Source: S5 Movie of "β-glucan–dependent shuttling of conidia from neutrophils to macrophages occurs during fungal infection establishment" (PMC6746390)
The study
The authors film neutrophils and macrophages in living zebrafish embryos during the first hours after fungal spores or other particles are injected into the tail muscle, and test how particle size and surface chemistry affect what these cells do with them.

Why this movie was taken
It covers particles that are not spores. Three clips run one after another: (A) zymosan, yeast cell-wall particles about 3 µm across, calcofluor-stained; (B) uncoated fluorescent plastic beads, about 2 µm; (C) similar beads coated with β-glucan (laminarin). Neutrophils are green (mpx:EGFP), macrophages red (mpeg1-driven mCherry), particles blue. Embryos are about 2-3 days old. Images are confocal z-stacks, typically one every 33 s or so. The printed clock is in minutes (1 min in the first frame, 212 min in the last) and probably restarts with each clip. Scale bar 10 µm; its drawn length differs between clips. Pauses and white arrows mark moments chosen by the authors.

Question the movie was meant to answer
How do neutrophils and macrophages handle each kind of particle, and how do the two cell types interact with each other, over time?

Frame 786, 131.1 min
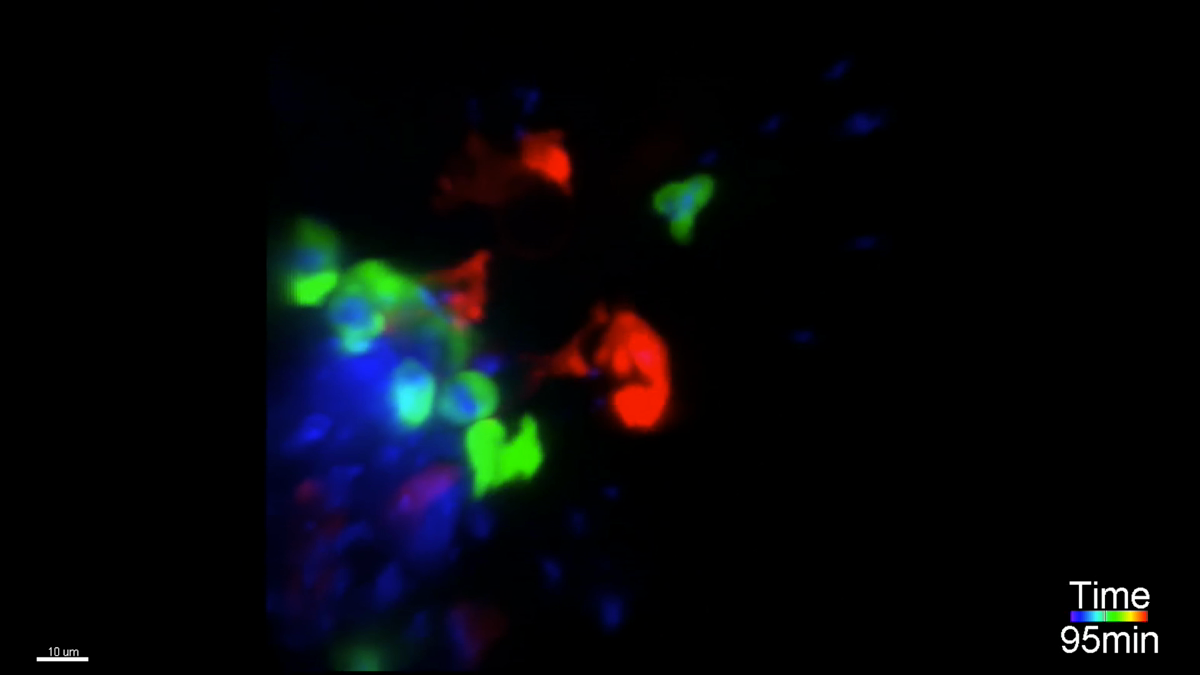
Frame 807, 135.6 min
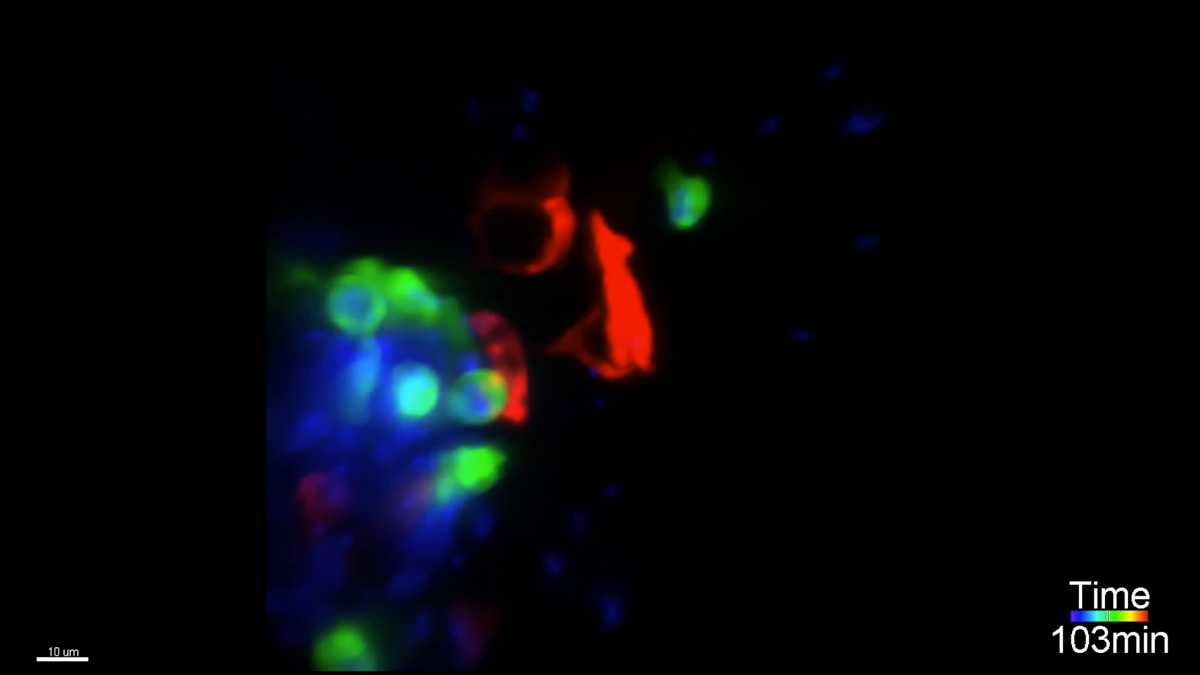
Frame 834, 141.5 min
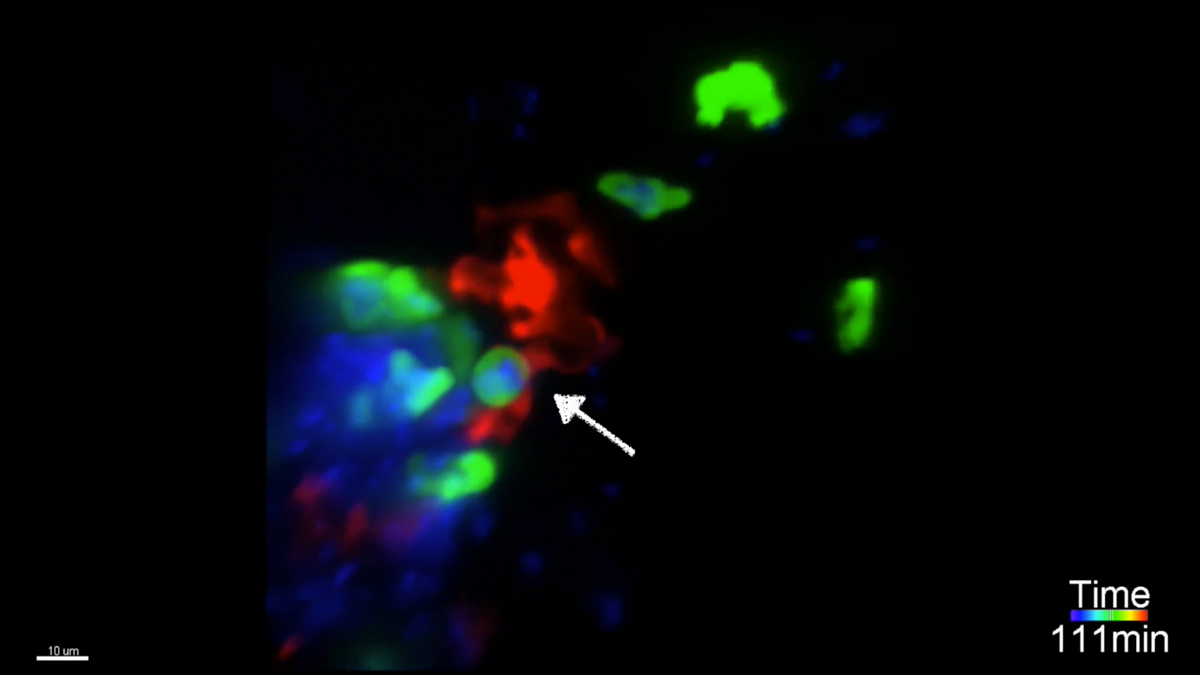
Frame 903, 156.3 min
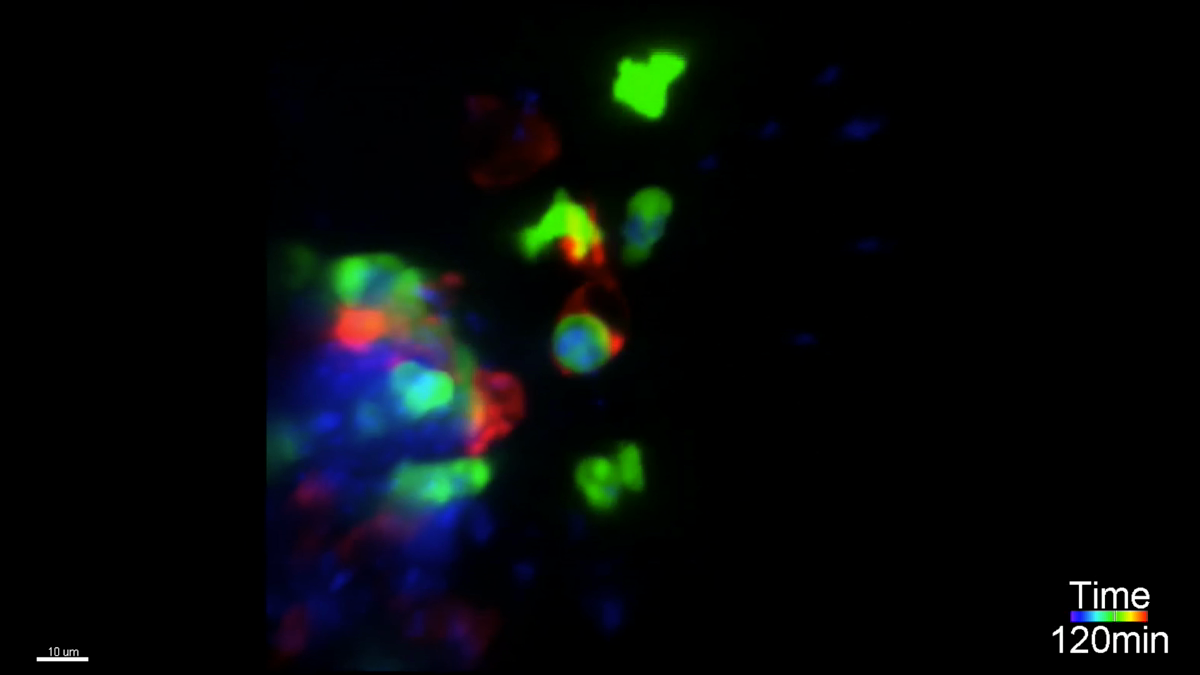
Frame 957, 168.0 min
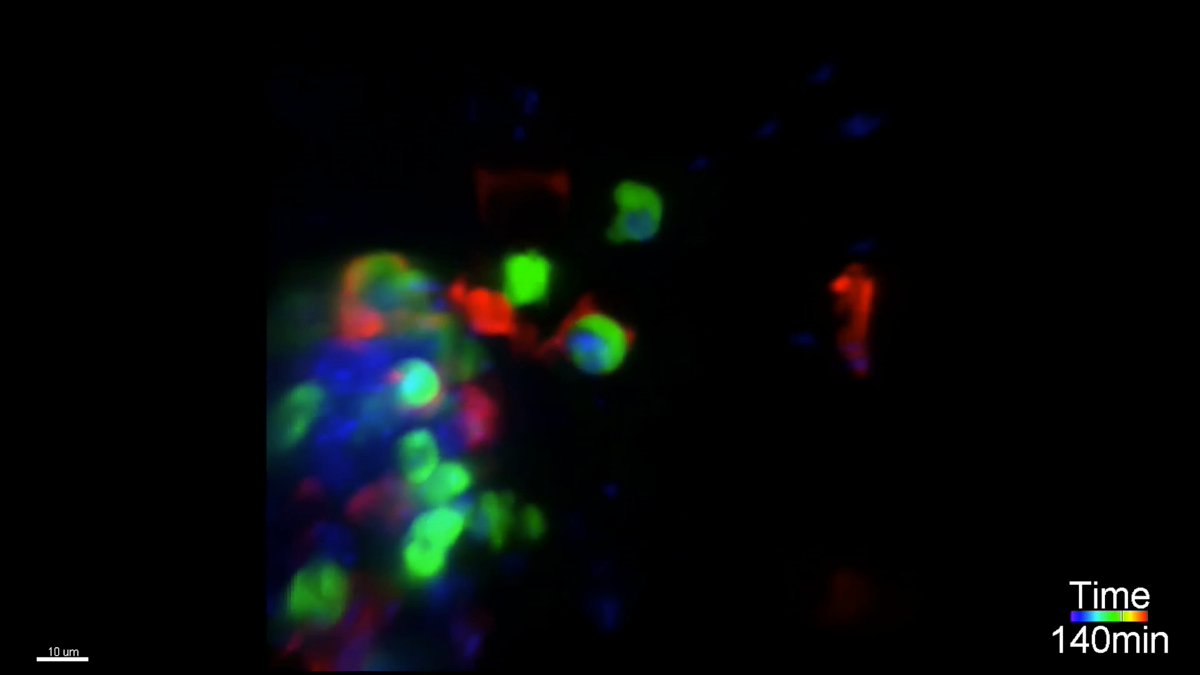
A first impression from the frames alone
Two neighbouring bead-packed neutrophils lose EGFP within about 5-12 min of each other, possibly at the same delay after wrapping. Frames and notes show the two cells as a round, loaded pair from about 79-81 min on the clock. One is enclosed by mCherry by about 122 min and loses EGFP at 170-171 min. The other has a partial mCherry rim at 132-140 min and loses most of its EGFP at 176-182 min, keeping its beads, with mCherry overlap afterwards. Both delays are then roughly 45-50 min. Inference: either phagosomes holding a whole neutrophil follow a reproducible maturation schedule, or both neutrophils follow an intrinsic death clock set when they loaded, with the macrophage only a container. The notes treated the second cell as uncertain and did not compare the timings.

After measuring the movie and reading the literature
Two swallowed neutrophils go dark about together
In one embryo, two of two clearly followed bead-filled neutrophils stayed green for roughly 42-53 minutes after a macrophage wrapped them and then lost their green about 8 minutes apart while their beads remained, but two cells wrapped almost together cannot show what sets the delay.

The tests that would decide this finding cannot be run here: timing many captured neutrophils, the raw z stack, a pH-stable neutrophil label, and macrophage depletion. The one further cell in the movie that could serve as a third case is blurred and leans against a fixed delay. 

What is seen is sound. In clip B two round neutrophils packed with plastic beads sit side by side at the edge of the deposit. Cell A is touched by macrophages from about 103 min, and a final cup closes round it at about 122 min. It stays green until 170 min and then loses most of its EGFP within about a minute, with a short tail; half loss is at 170.8 min. Its neighbour B, absent from the passages I read, is also wrapped: a red cup covers half its outline at 126 min and 70-80% by 132-139 min. It fades at 177-182 min, half at 179.2 min, leaving its beads. So 2 of 2 clear cells lost EGFP 42-53 min after wrapping. 

Beads persist through both falls. One loaded, unwrapped neutrophil in the same stack shows no sustained loss over a track from 43 to 211 min. Bleaching or focus alone therefore does not explain the losses, though B is blurred and overlapped. 

Several measurements are less tidy. Red never covers more than 67% of A's outline or 83% of B's in projection, and A was partly covered once before, at 113 min, which would make its delay 57 min. Both cells dim somewhat before their main fall. Cell C fades gradually, perhaps 30-35 min after ringing. Lower cells with red beside them stay green to 211 min, but enclosure is not shown. 

The interpretation remains open. The two cells were loaded within about 20 min of each other and wrapped 3-15 min apart, so counting from either event gives similar intervals. The one free loaded cell argues against a universal loading timer, but not against one that depends on bead dose. Acid quenching, membrane breach and digestion are untested. 

The source paper already reports frequent captures, loss of EGFP with beads retained, and acidification as the likely cause. Its figure shows cell A, with repeated stamps that hide the delay. Lags before corpse acidification in flies and timed corpse breakdown in worms are known. What is left is a second captured neighbour and a measured delay in two cells.

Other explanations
1) Neutrophil death clock set at loading (about 15%). FOR: A and B loaded within about 20 min of each other (arrivals about 54 and 64-66 min, both round by 75-79 min), so load-to-loss is about 104-125 min in either pairing, as alike as the wrap-to-loss delays. AGAINST: D, 1 cell, carries beads when its track starts at 43 min and is still green unwrapped at about 192 min, 149 min later; by eye it was loaded by about 19 min, but identity before 43 min was not tracked. A clock depending on bead dose or position survives. 
2) Coincidence or shared local insult at the deposit margin (about 7%). FOR: both cells sit there at first. AGAINST: A had been carried out of the margin; by eye the lower green group does not drop at 170-183 min (not measured). 
3) Focus or z exit, bleaching, occlusion (about 3%). AGAINST: beads persist through both falls, D does not dim. B is deep in overlap, so a z contribution to its curve is not excluded. 
4) A fixed maturation schedule (a stricter form of the best reading; about 12%). FOR: 2 of 2 at 42-53 min. AGAINST: cell C, ringed from about 125-130 min, fades gradually, green/blue ratio under 0.7 by 158-163 min, about 30-35 min after ringing; heavily overlapped. The lower group has red beside it from about 146 min and is green at 211 min; enclosure is not shown, but if enclosed it would be a counterexample.

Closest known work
Nearest: PMC6746390 (source, passages opened): same movie, same cell A, same loss with beads kept, acidification proposed; left as new are cell B's wrapping and loss and the measured delay in 2 cells. PMC7612538 (opened): Drosophila macrophages in vivo, uptake about 5-7 min, an initial lag, maximal corpse acidification about 25 min, uptake not always synchronised with acidification; same kind of lag, different animal, corpse and reporter. PMC11581207 (opened): C. elegans polar body, membrane breakdown inferred 10±3 min after internalisation and cargo loss 86±19 min; same idea of timed breach, different system. PMC3485219 (opened): phagosomes with aged red cells mature later than IgG-opsonised ones in smooth muscle cells. PMC11024195 (opened): EGFP quenching as a readout of efferocytic acidification. PMC9674339 and PMC9184625: search entries only, not opened. In 6 searches no paper turned up timing EGFP loss in whole neutrophils swallowed in zebrafish; the search covers titles and abstracts only.

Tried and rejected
Bleaching or focus as sole cause (beads persist, D stable). The 156-158 min drop of A as a first stage of loss: mostly an overlying neutrophil. Cell C as a third timing: overlapped, slow. Lower deposit group as a firm counterexample: enclosure not demonstrable. Assigning each arriving neutrophil to A or B: ambiguous at frames 697-724. First fall curve of B used a drifting mask at frames 1057-1072; replaced by a fixed mask. The 90% crossing for B (169.1 min) reflects its earlier dip, not the main fall, and is not used. Earlier wording corrected: 7 searches were 6; wrappings are 3-15 min apart, not 4-14; D's tracked record starts at 43 min.

